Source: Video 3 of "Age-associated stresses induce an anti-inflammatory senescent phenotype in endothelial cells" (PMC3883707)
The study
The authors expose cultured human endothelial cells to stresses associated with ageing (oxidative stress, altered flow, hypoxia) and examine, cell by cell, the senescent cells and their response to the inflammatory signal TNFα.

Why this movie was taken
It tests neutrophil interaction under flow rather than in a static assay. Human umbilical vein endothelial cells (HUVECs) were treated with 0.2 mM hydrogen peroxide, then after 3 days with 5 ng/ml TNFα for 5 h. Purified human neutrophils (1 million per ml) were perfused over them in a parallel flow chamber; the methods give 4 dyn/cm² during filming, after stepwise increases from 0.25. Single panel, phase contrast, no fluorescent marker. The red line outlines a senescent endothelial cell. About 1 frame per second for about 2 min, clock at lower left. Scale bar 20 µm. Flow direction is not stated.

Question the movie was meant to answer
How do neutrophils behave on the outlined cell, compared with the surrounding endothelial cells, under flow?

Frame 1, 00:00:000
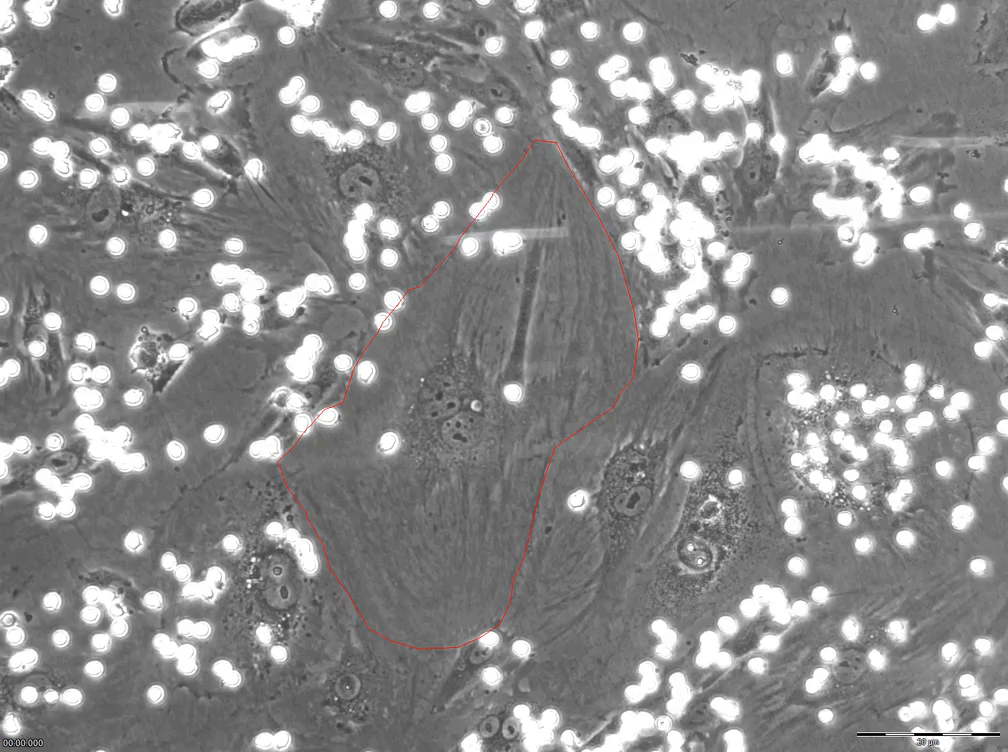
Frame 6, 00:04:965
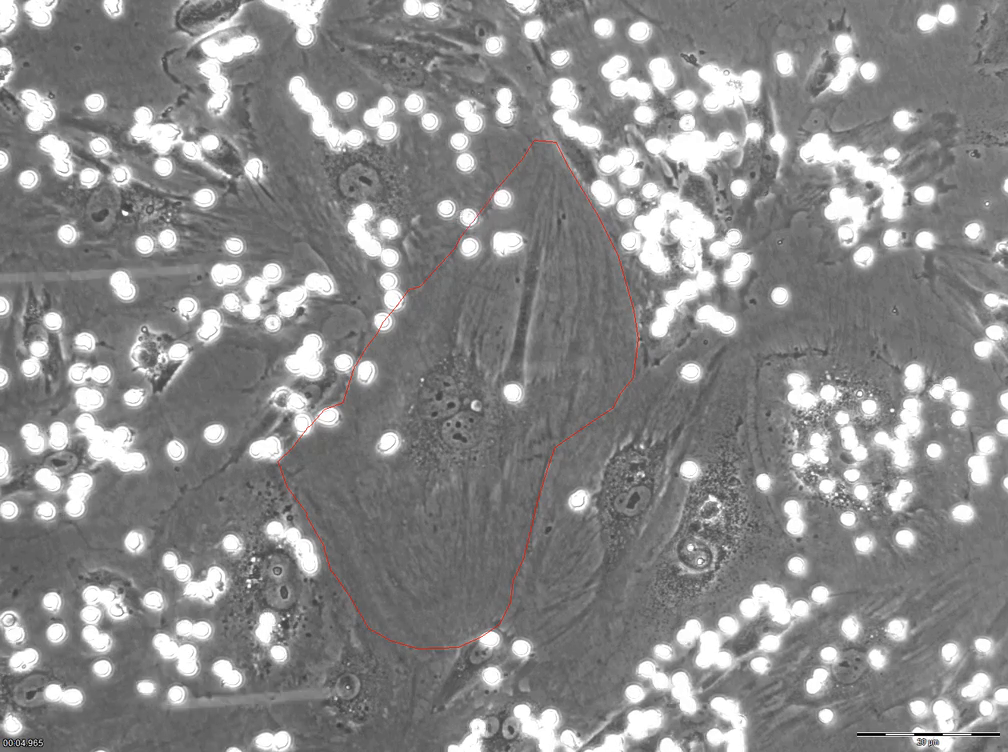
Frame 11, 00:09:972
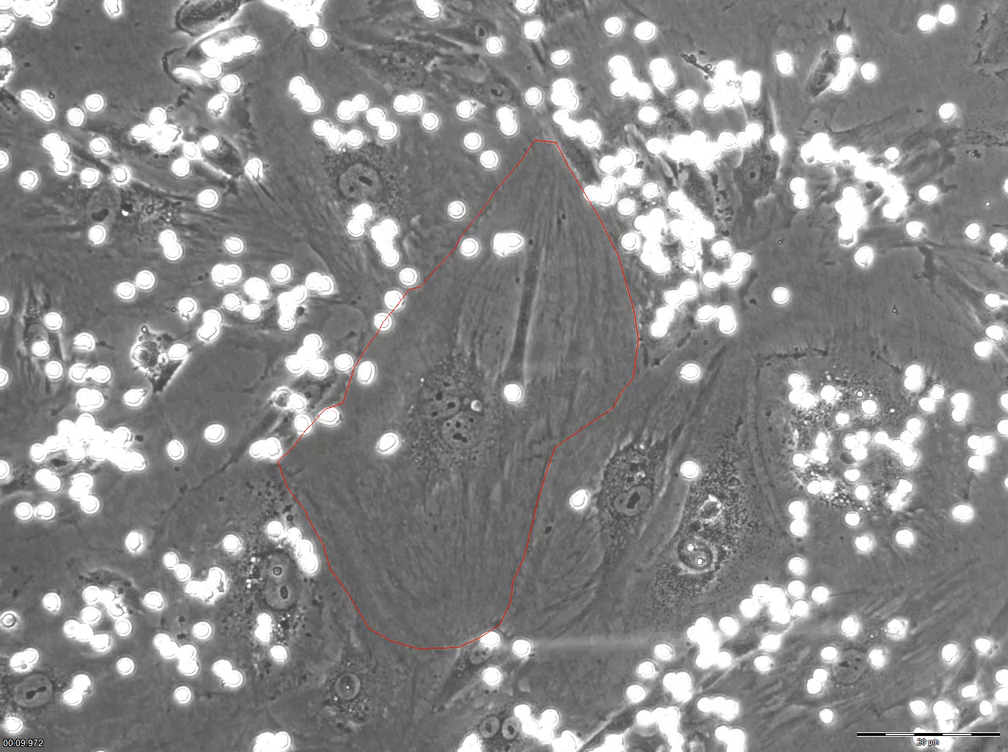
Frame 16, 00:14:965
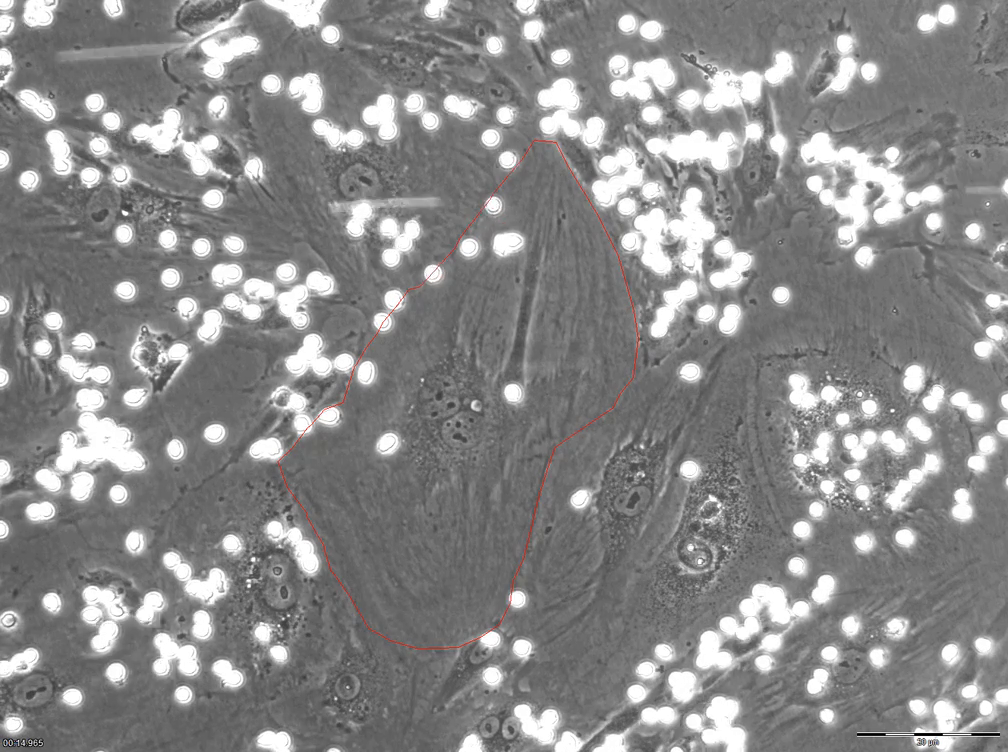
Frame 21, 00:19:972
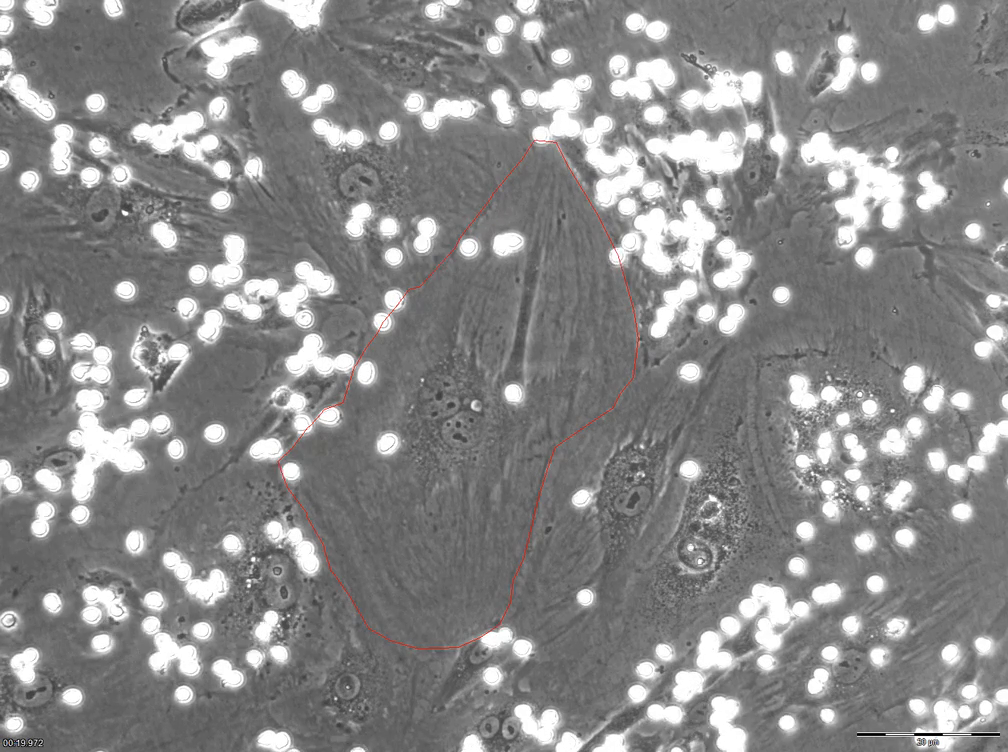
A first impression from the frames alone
The slow-rolling neighbour also gains no lasting neutrophils, so rolling speed and firm arrest come apart. Seen: the same two well-separated neutrophils sit on this neighbour at the start and the end. The visitors that slow on it (about 35-48 s, 47-59 s, 65-82 s and 109-120 s) roll on without visibly joining them. The outlined cell also keeps its original few and adds none. The two cells therefore differ clearly in rolling speed, but not visibly in new arrests during these two minutes. The notes treat 'none stays' as a property of the outlined cell, yet its best comparison cell behaves the same way. Established: selectin-mediated rolling and chemokine- and integrin-mediated arrest are separable steps. Inference: the outlined cell may mainly lack tethering or slow-rolling ligand, while conversion to arrest is rare on both cells at this shear. The dense coverage elsewhere would then date mostly from the lower-shear steps before filming.

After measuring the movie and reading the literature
Slow rollers pass without stopping; too few to judge
In one two-minute movie, none of the white blood cells followed rolling over a sparsely covered area, or skipping faster across the aged cell beside it, stopped for good, but lasting stops look uncommon at this flow, so finding none on both does not show that rolling and stopping are separate defects.

Untested first. Whether rolling and arrest come apart needs ligand blocking, ligand staining, the earlier low-shear steps and many more rollers. None is in the files, so that part of the finding is neither shown nor refuted.

What is seen. This is one field. On the sparse area next to the outlined senescent cell, 0 of 21 moving track segments ends in a new arrest; the median step is 11 px per frame and the longest stay 2 frames. Three bound neutrophils, not two, remain throughout, and the area is probably two cells. Across the outlined cell's interior, 0 of 7 linkable crossings ends in an arrest, with a median step of 44 px. In 7 of 7 the neutrophils slow after the border, linked by eye. Not all goes this way: a few slow tracks (5-15 px per frame) lie just inside the outline's rim, and about ten upper detections could not be linked. A separate test places 0 of 125 gains and 0 of 155 losses in either area.

What zero means. Exposure was 103 and 40 roller-frames, so true rates up to about 2.9 and 7.5 arrests per 100 would fit zero. Elsewhere, three clean arrests and 23 loose candidates give 0.11-0.83 per 100, predicting less than one arrest on either cell. The 125 raw gains would give 4.5 per 100, and then zero on the neighbour would be notable. Those I viewed were mostly crawling, but I did not view all. The comparison is therefore weak.

What explains it. The Methods accumulate neutrophils at 0.25 dyn/cm² and film at 4, so the reader's idea that the dense coverage predates filming is stated procedure. The movie only agrees loosely: persistent bright area falls 4%, while 148 of 363 stationary tracks begin later, many as fragments. The paper says neutrophils skipped across the outlined cell, and shows that some senescent cells lack E-selectin (Fig 5). That these two cells differ in selectin is inference.

Source and literature. The source paper is also the nearest known work. It reports the skipping but, in the text and Figures 4 and 5, no speeds or arrest rates. The other figures were not opened as images. Slow rolling and adhesion as distinct steps are known (PMC5098908).

Verdict. The observation is sound, its caution is fair, and the separation of rolling from arrest is untested here. What remains is a measured slowing at one cell border.

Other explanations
1. Real dissociation: neighbour has selectin but little arrest signal or integrin ligand. Consistent with 0 of 21 segments, and favoured if many of the 125 raw gains are real. Against: three bound neutrophils there, one changing shape, show arrest occurred earlier. About 12%.

2. Higher shear alone limits arrest everywhere: fits the Methods; part of the favoured account, not separable from it here.

3. Capture by bound neutrophils: visitors first seen touching a bound neutrophil at frames 27, 63 and 77; but the visitor of frame 63 was already seen upstream at frames 61-62, so it does not count. At most 2 examples, not tested against chance; does not explain border slowing.

4. Tracking error in dense areas: real and makes the field arrest rate uncertain by a factor of about 40. Each visitor in the two sparse areas can be seen by eye.

5. Local flow or height difference between cells: not measured. Streaks of free cells look alike over both by eye only.

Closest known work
PMC3883707 (opened): nearest. Same movie; reports skipping on the outlined cell, loss of rolling and adhesion, and low-shear accumulation. Left as new: measured speed change at the border in 7 of 7 crossings, and the zero counts of new arrests on both cells.
PMC4326911 (passages): same group; senescent cells with little neutrophil adhesion after TNF; no rolling speed in the passages read.
PMC5098908 (passages): slow rolling and adhesion as distinct steps on coated chambers and in mouse; same principle, no single-cell endothelial comparison in the passages read.
PMC6543489 (not opened, abstract opening): endothelial subpopulations after LPS; no rolling seen in the abstract.

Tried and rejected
Linked tracks over the field: 23 arrest candidates, all viewed, many identity swaps. Occupancy test: 125 gains, 155 losses, mainly crawling or jostling in the 26 gains viewed. Restricted to sites at least 14 px from a bound cell: 4, of which 3 accepted; (945,481) later moves and (594,87) is rejected as a nearby shift by eye. Cross-movie comparison dropped for lack of rollers. Speeds in µm dropped because of the doubtful bar.

